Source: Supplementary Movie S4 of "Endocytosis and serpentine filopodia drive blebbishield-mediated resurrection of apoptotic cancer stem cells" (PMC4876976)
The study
The authors work with human RT4 bladder cancer cells. In earlier work they described "blebbishields", structures that apoptotic cells build from their apoptotic bodies and that can fuse with one another into attached spheres. Here they study the cellular and molecular events behind blebbishield formation and sphere formation, including membrane traffic, filopodia and VEGF signalling.

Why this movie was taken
It tests a drug on spheres that have already formed. Blebbishields were isolated with medium containing cisplatin and lithium chloride and left to form spheres for 16 h; PMA (phorbol-myristic acetate) was then added and the spheres were filmed. The frame label says PMA 100 nM (one methods passage says 100 ng/ml). Single panel, greyscale transmitted light, no fluorescent marker mentioned; the exact optical mode is not stated. The parental RT4 line (RT4P) is likely but not stated for this movie. No untreated control is in this file. The printed clock (Hr : Min) runs from 00:00 to 02:46 over 80 frames, about 2 min apart. No scale bar is given.

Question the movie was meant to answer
Do the shape and organisation of the spheres and their cells change over time after PMA is added, and if so, how and when?

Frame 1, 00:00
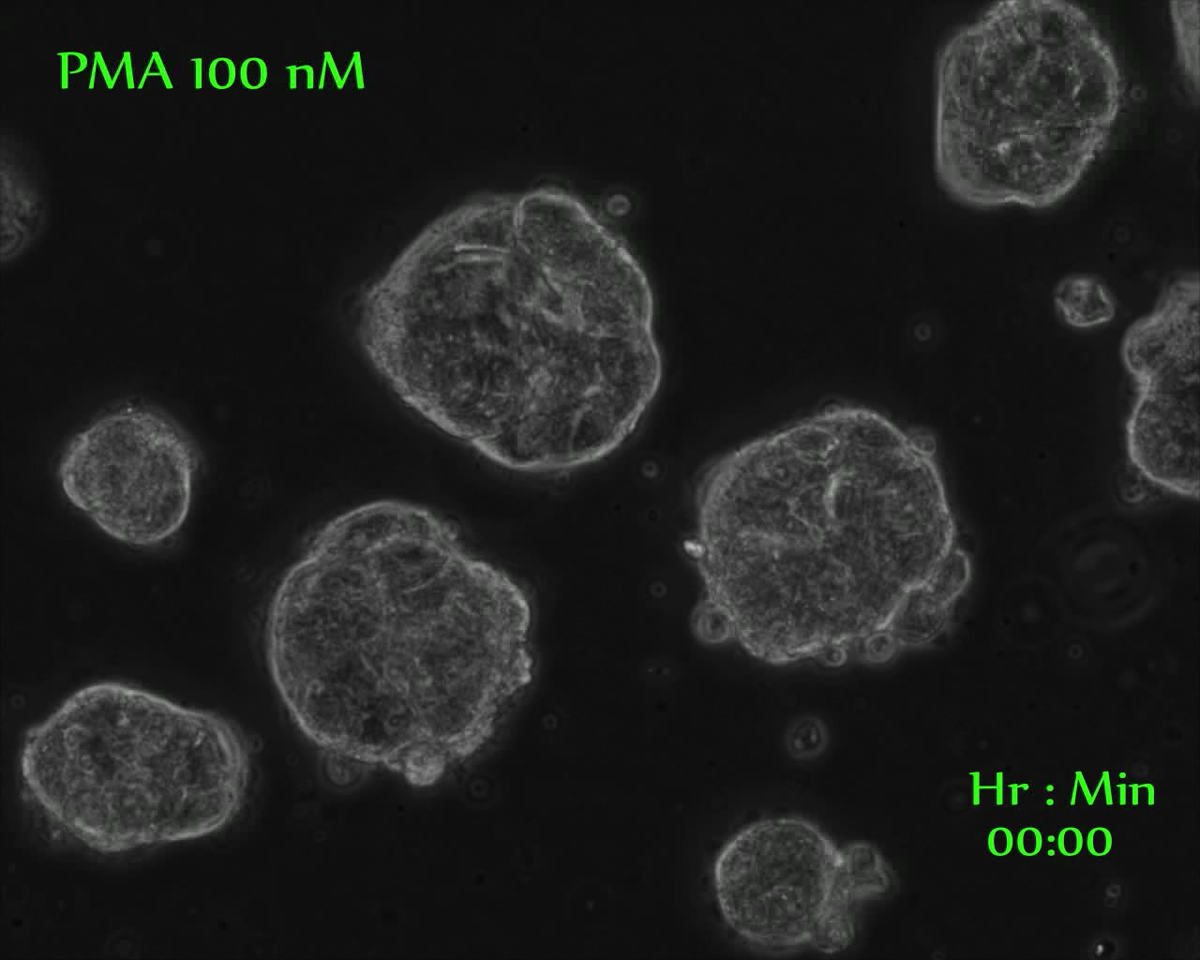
These spheres are aggregates of RT4 bladder cancer cells rebuilt from apoptosis: in the authors' earlier work, dying cells gathered their apoptotic bodies into blebbishields, which then fused with one another into spheres. Such a cluster would be expected to hold its shape through a balance of cell-cell adhesion (probably E-cadherin, since RT4 is epithelial), contractile cortical actomyosin, and membrane traffic supplying and retrieving surface. PMA perturbs that balance by mimicking diacylglycerol and switching on conventional and novel protein kinase C, which in other epithelia remodels actin and can loosen junctions and scatter colonies. The experiment asks whether spheres already formed over 16 h keep their organisation under that signal.

At the start of filming the spheres are compact and separate. Most present a smooth, continuous outer boundary, and individual cell borders are hard to make out inside, as expected if the members are tightly apposed or fused. Several remain lobed, with a seam or cap marking a subunit, probably an incompletely merged partner. Small round bodies cling to some rims, plausibly blebs or apoptotic bodies that were not incorporated. No sphere is visibly coming apart, so this frame serves as the reference, although without an untreated control later changes cannot be assigned to PMA by this movie alone.

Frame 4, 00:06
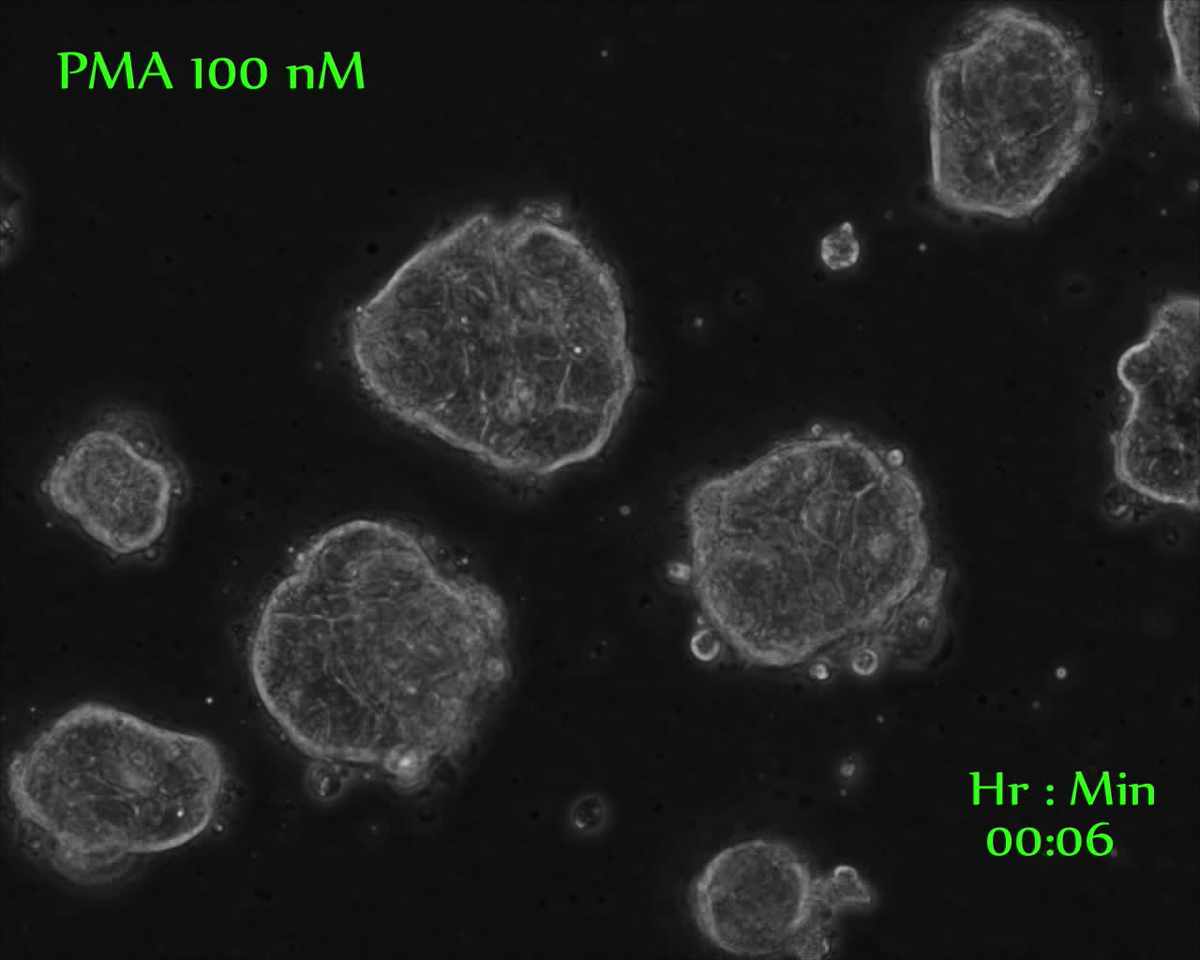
Within six minutes the spheres remain whole, but their internal organisation becomes easier to read. In the two large central spheres, thin lines that look like cell-cell borders or narrow clefts emerge progressively from 00:02 onward and join into partial polygons. This suggests that at least part of each sphere consists of separate, tightly apposed cells rather than one fused mass. PKC activation can retune cortical actomyosin and junctions within minutes, so early tightening or loosening of these contacts is possible. However, bodies at the rims also sharpen, so a shift in focal plane could reveal borders that were already there.

The smallest sphere on the left takes on a dented outline with a looser fringe of small bodies, and the lobed sphere at the right edge becomes more indented, both consistent with uneven cortical tension. No cell leaves a sphere. One tiny cluster travels independently of the others, probably drifting unattached rather than crawling.

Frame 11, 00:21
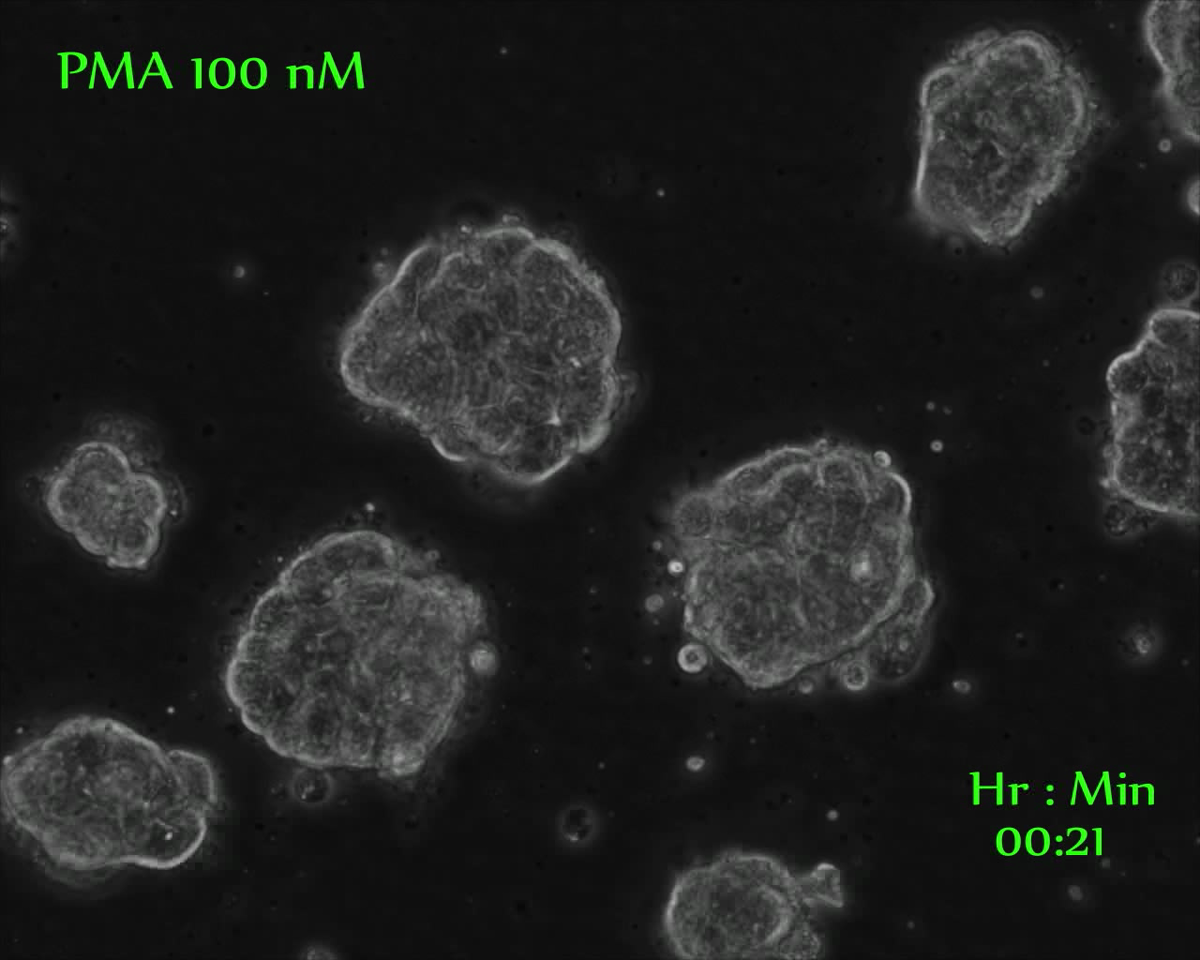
The spheres are losing their compact, shared surface, and their member cells are becoming individually distinct without separating. Between about 00:10 and 00:21 the smooth rims turn scalloped as surface cells bulge outward with grooves between them, most clearly in the large central spheres. The smallest sphere becomes clover-shaped, the lower-left one pushes out a rounded lobe from about 00:12, and a cell on the lower-left rim of the upper central sphere starts to bulge by about 00:19. In that sphere, a contact where several cells meet widens into a small bright triangle by 00:12, perhaps a gap opening.

This resembles decompaction: each cell rounds up when its own cortical tension outweighs adhesion to its neighbours. PKC could do this by weakening junctions, raising actomyosin contractility, or both; the movie cannot separate them. The spheres keep roughly their overall size and shed no obvious cells, so cohesion persists. Because outlines change across several spheres, refocusing, which I raised earlier, cannot easily explain it all, though a PMA-specific cause still needs a control.

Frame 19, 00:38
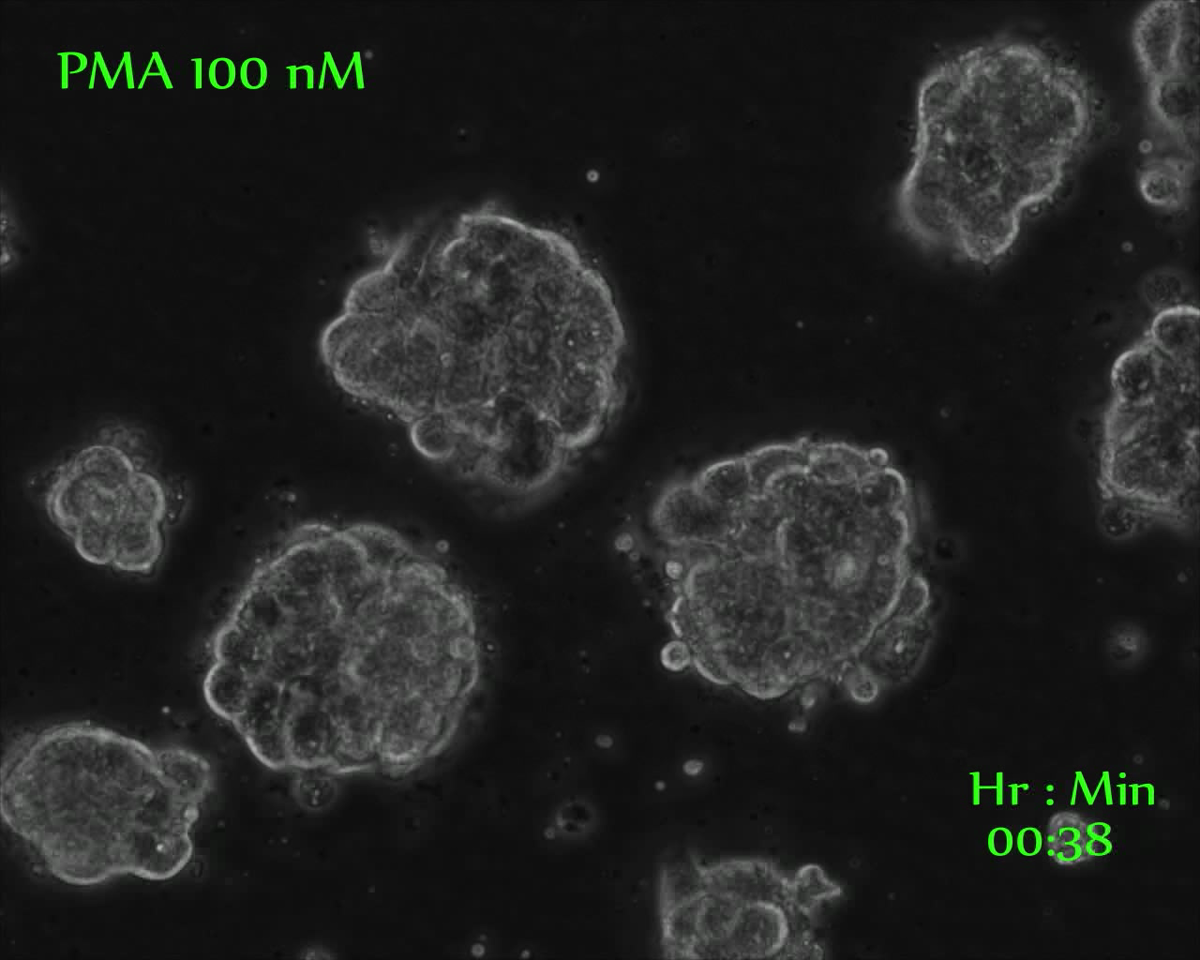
Decompaction has gone from shallow scalloping to rounding of individual surface cells, which now hold on by narrower contacts. On the lower rim of the upper central sphere, the cell that had begun to bulge is a hemisphere by about 00:27 and nearly spherical by 00:38, while a broader lobe at its left end becomes set off by a notch. The lower central sphere gains a beaded rim, the right central sphere pushes out rounded lobes, and the smallest becomes a rosette.

Deepening grooves mean that the free surface of each cell grows at the expense of shared contact, as expected when cortical tension outweighs adhesion. In pancreatic carcinoma monolayers, PKC activation rounds cells and dismantles their junctions through ROCK-II and non-muscle myosin II (PMC2685374), so contraction and junction loss may act together here; osmotic swelling is less likely but not excluded. Outer cells, with neighbours on fewer sides, seem to respond most clearly, although deeper cells are harder to resolve.

The triangular gap I suggested earlier shrinks instead of widening, and a second small bright wedge appears across the dark cell beside it, so contacts there are being reshaped but have not split. No cell clearly detaches, so residual adhesion still holds the spheres together.

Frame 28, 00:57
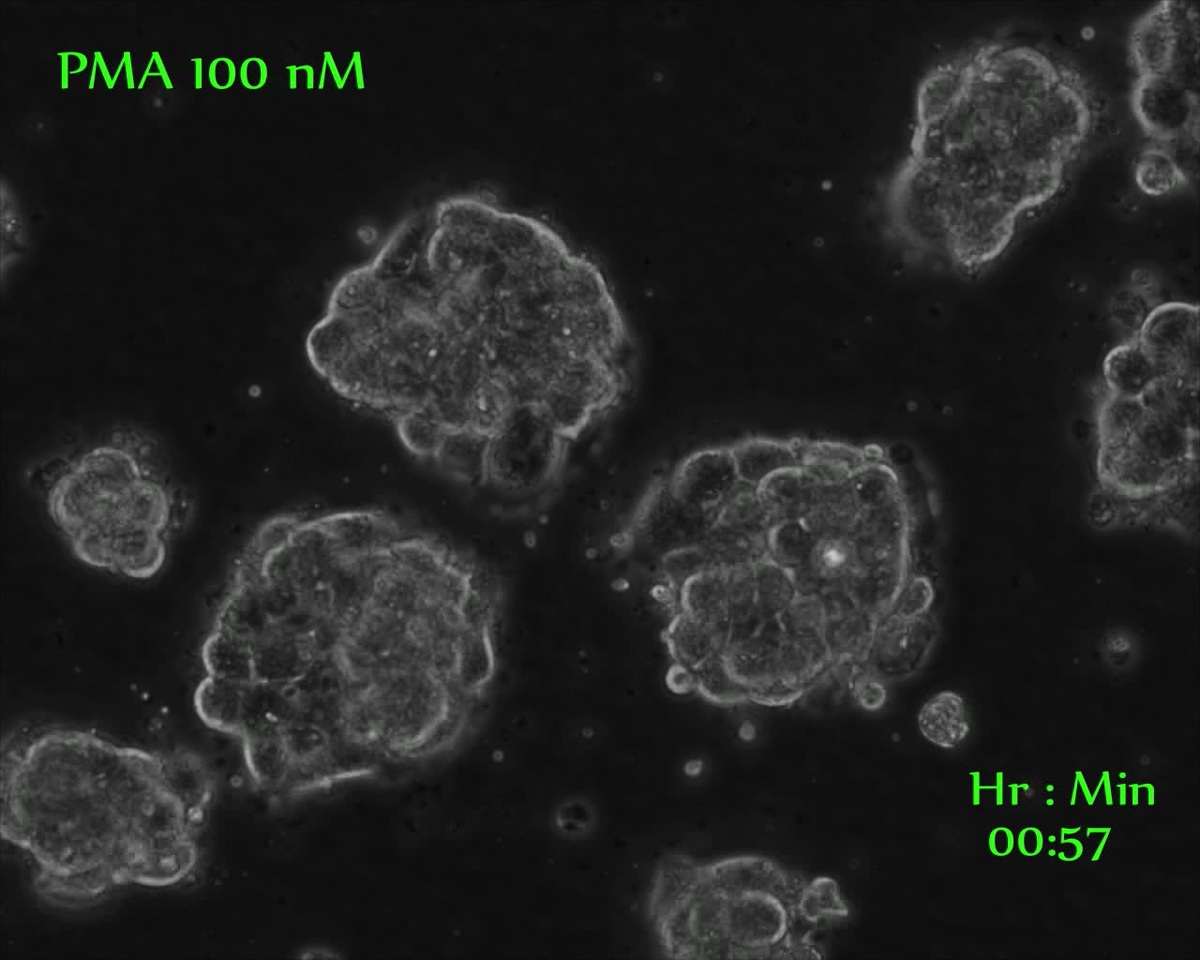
Decompaction now reaches the interior, and some edge cells begin to reach outward. In the right central sphere, arcs around individual cells sharpen from about 00:42, and by 00:54 its lower half resolves into several bounded cells. Its upper-left lobe, rounded at 00:38, is drawn out from about 00:46 into a tapered, low-contrast edge. The upper-right sphere changes in the same way: from about 00:42 a blurred apron widens beyond its lower-left rim, and similar soft arcs lie beyond the lower tip of the upper central sphere. The lower central sphere gains long, nearly straight margins below and to the right.

A cell that only rounds up under cortical tension should not taper like this, so these cells are probably starting to spread on the dish. The aprons are blurred while the rounded rims are sharp, which would fit thin cell edges lying below the focal plane, so spreading could have begun earlier than it shows. In other epithelia, PKC activation promotes spreading through actin and integrins; neither can be confirmed here. The nearly spherical cell on the upper central sphere stays attached and becomes less round, so its rounding did not lead to detachment. The spheres loosen without dispersing.

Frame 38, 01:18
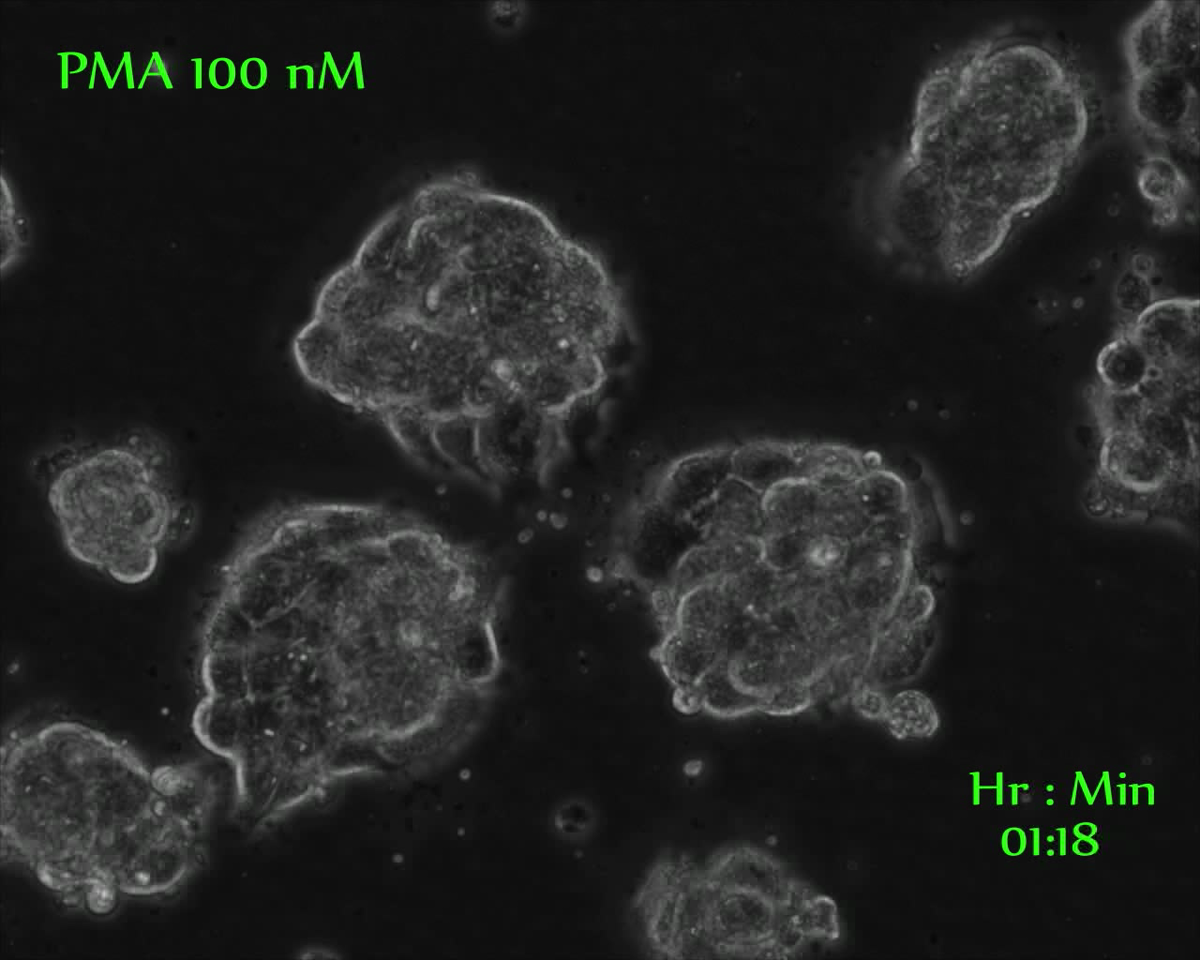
Edge cells are now flattening and reaching outward at several spheres, which strengthens the case for spreading on the dish over simple rounding. Along the lower rim of the upper central sphere, the formerly bulging cells lose their round outlines from about 01:03 and become a low-contrast fringe divided by narrow, finger-like ridges. The right central sphere's upper-left lobe thins and widens, the upper-right sphere's blurred apron broadens around a darker disc, and the lower central sphere draws its lower-left margin into a point. PKC could drive this through Rac-dependent actin protrusion and integrin adhesion, with the ridges perhaps being retraction fibres or folds between flattened cells.

The response is uneven: the smallest sphere becomes smoother on one side while keeping a round lobe below, and borders inside the right central sphere fade, so decompaction is not uniformly progressive, although focus could contribute to the fading. By 01:01 a second drifting cluster, larger than the tiny one seen at the start, touches the right central sphere's lower-right rim and stays there, consistent with adhesion but without visible fusion. No cells clearly leave the spheres.

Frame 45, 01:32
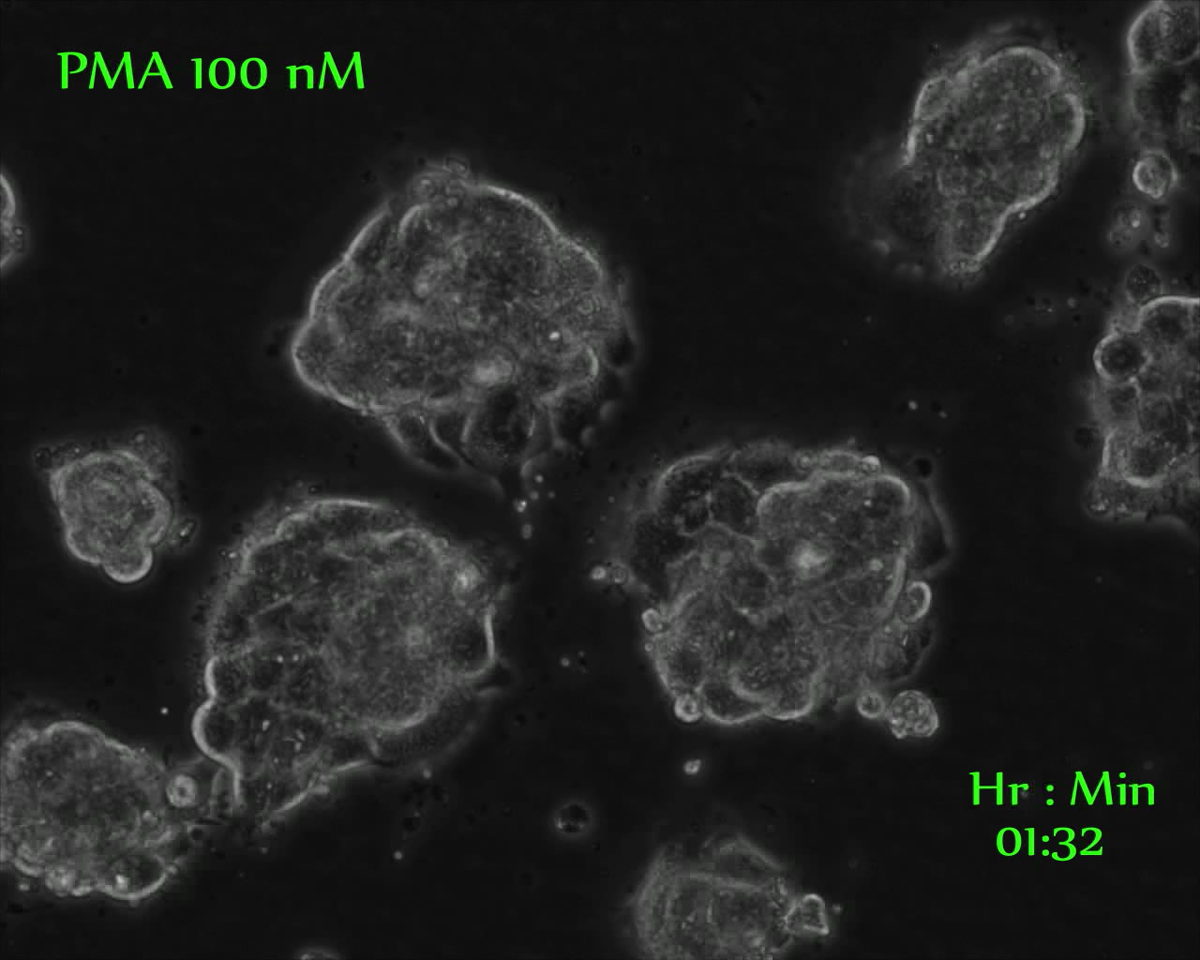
The flattened edge cells now look more like a continuous sheet spreading while still joined than like cells scattering. Along the lower rim of the upper central sphere, spaces between the finger-like ridges resolve by 01:32 into broad, low-contrast cells, so those ridges are better read as margins or folds of neighbouring cells than as retraction fibres. The right central sphere's upper-left lobe likewise shows clearer, partly polygonal cell outlines, suggesting that contacts persist as the cells thin.

PKC-driven actin protrusion and adhesion to the dish, with partial retention of cadherin junctions, would fit this. Meanwhile, the upper sphere's left margin smooths, perhaps as tension is redistributed. On the right sphere's left rim, a small rounded body becomes distinct around 01:28 and persists, plausibly a bleb. Small particles line up beyond the upper sphere's fringe, most simply by drift; gathering by filopodia is less likely, because in another epithelial cell line PMA makes filopodia decline rapidly while ruffling increases for about two hours (PMC5575509). No cell clearly leaves a sphere.

